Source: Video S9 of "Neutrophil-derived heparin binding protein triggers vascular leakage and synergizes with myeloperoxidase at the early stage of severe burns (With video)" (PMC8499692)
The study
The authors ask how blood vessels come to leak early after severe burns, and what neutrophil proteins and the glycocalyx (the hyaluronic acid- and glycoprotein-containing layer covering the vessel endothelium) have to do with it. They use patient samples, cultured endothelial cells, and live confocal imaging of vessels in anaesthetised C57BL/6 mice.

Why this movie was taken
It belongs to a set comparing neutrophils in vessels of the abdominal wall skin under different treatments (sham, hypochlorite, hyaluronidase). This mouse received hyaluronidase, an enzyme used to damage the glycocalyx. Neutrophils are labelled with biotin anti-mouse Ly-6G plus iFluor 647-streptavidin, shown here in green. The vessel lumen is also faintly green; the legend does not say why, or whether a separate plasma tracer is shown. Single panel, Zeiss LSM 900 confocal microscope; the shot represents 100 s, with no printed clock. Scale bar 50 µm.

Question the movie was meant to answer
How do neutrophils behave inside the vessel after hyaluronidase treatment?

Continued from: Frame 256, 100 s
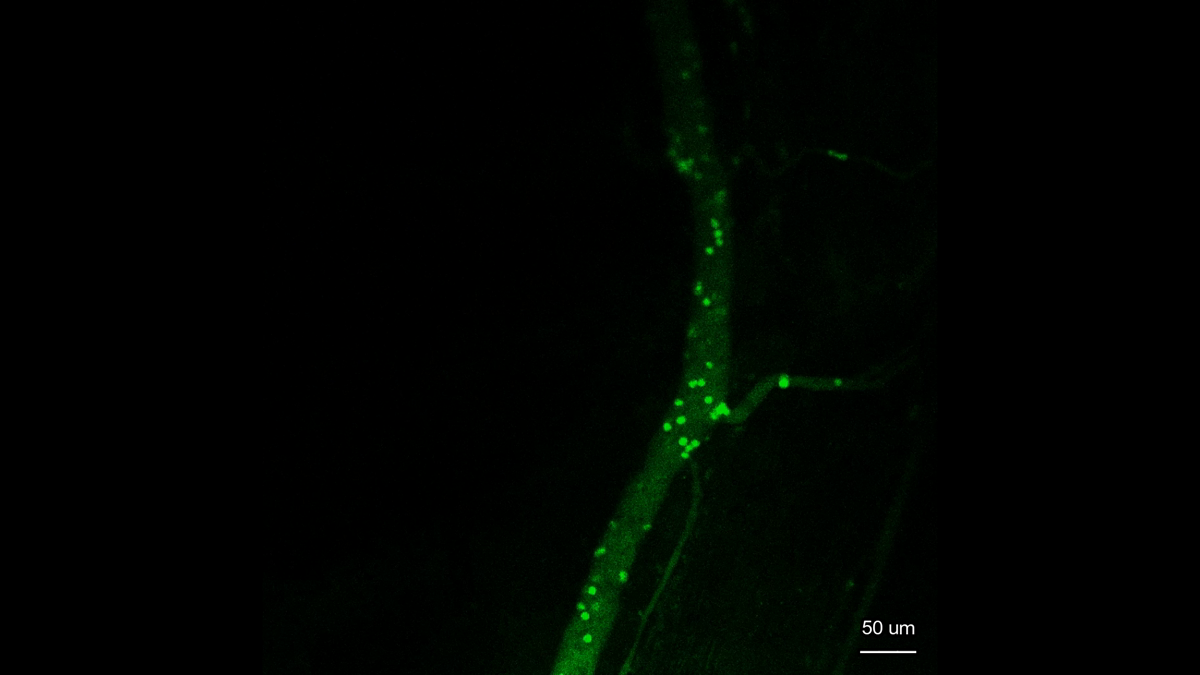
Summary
Neutrophils in this probable venule mostly roll slowly along the endothelium, pause, and sometimes arrest. In venules generally, selectin bonds support rolling and integrins firm arrest; neither was imaged here. At 0 s, Ly-6G-labelled cells already lie along both walls. From 2 s, the movers all go in one direction, mostly at about 2-15 µm/s, while immediate neighbours stay put, so adhesion differs from cell to cell. About half of the detected cells stay within 3 µm over 2 s, and about a quarter of sites are still occupied 10 s later.

Arrest is partly reversible: wall-bound cells release by 12 s, and one of the pair at the branch mouth creeps from 78-84 s, then rolls off by 92 s. Held cells act as temporary brakes. Queues form and largely dissolve behind the mouth pair (35-43 s) and upstream (63-71 s), and another clump packs at the mouth by 100 s. Several cells never let go.

A neutrophil squeezes along a capillary toward the venule at about 43-45 s, then lodges. The side branch's cells stay fixed for 100 s. None visibly emigrates, and signal outside the vessel does not rise.

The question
After hyaluronidase, most visible neutrophils interact with the vessel wall: they slow-roll in stop-and-go fashion, crowd temporarily, and a minority stays arrested. The movie answers this descriptive question clearly for one vessel. The 0, 29, 47, 75 and 100 s frames show wall-associated cells throughout; the 2-12 s sequence shows rolling and release.

It only partly answers whether the enzyme causes this. In the sham movie's widest vessel, only about a fifth of cells keep their place over 2 s, and under a tenth of sites stay occupied 10 s later, which supports an effect. But neutrophils also roll slowly there, and its smaller vessels hold about as large a fraction of stationary signals as here, so vessel choice matters. In other venules, degrading the glycocalyx does increase leukocyte adhesion [PMC10909409]. Glycocalyx loss is not shown, there is no pre-treatment period, and one image per 2 s misses free-flowing cells. Matched vessels in several mice are needed. No emigration in 100 s does not exclude it later.

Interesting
1. Neutrophils linger where smaller vessels join: one holds at the branch mouth throughout, a cluster persists at a junction farther upstream, and about four sit beside the next narrow vessel by 100 s. Yet another holds for 100 s away from any visible branch. Disturbed flow or locally richer adhesion molecules could explain the pattern. Moderately sure of it in this one vessel, unsure of the cause. Test by mapping arrest sites against flow tracers and P-selectin or ICAM-1 staining.

2. The capillary neutrophil inches on after lodging: from 45 to 100 s its front creeps about 11 µm and its rear about 7 µm, so it lengthens from 14 to 18 µm. It may be stiffened or adherent, and could obstruct perfusion. Lodging is fairly certain, obstruction is not. Test with a plasma or red-cell tracer and integrin-blocking antibodies.

3. The side branch's neutrophils stay within about 3 µm of their sites, and no other labelled cell is seen passing them. I called this firm arrest, but weak or stalled flow could explain it equally well. Confident they are still, unsure why. Test by measuring red-cell velocity in the branch, then blocking β2 integrins.

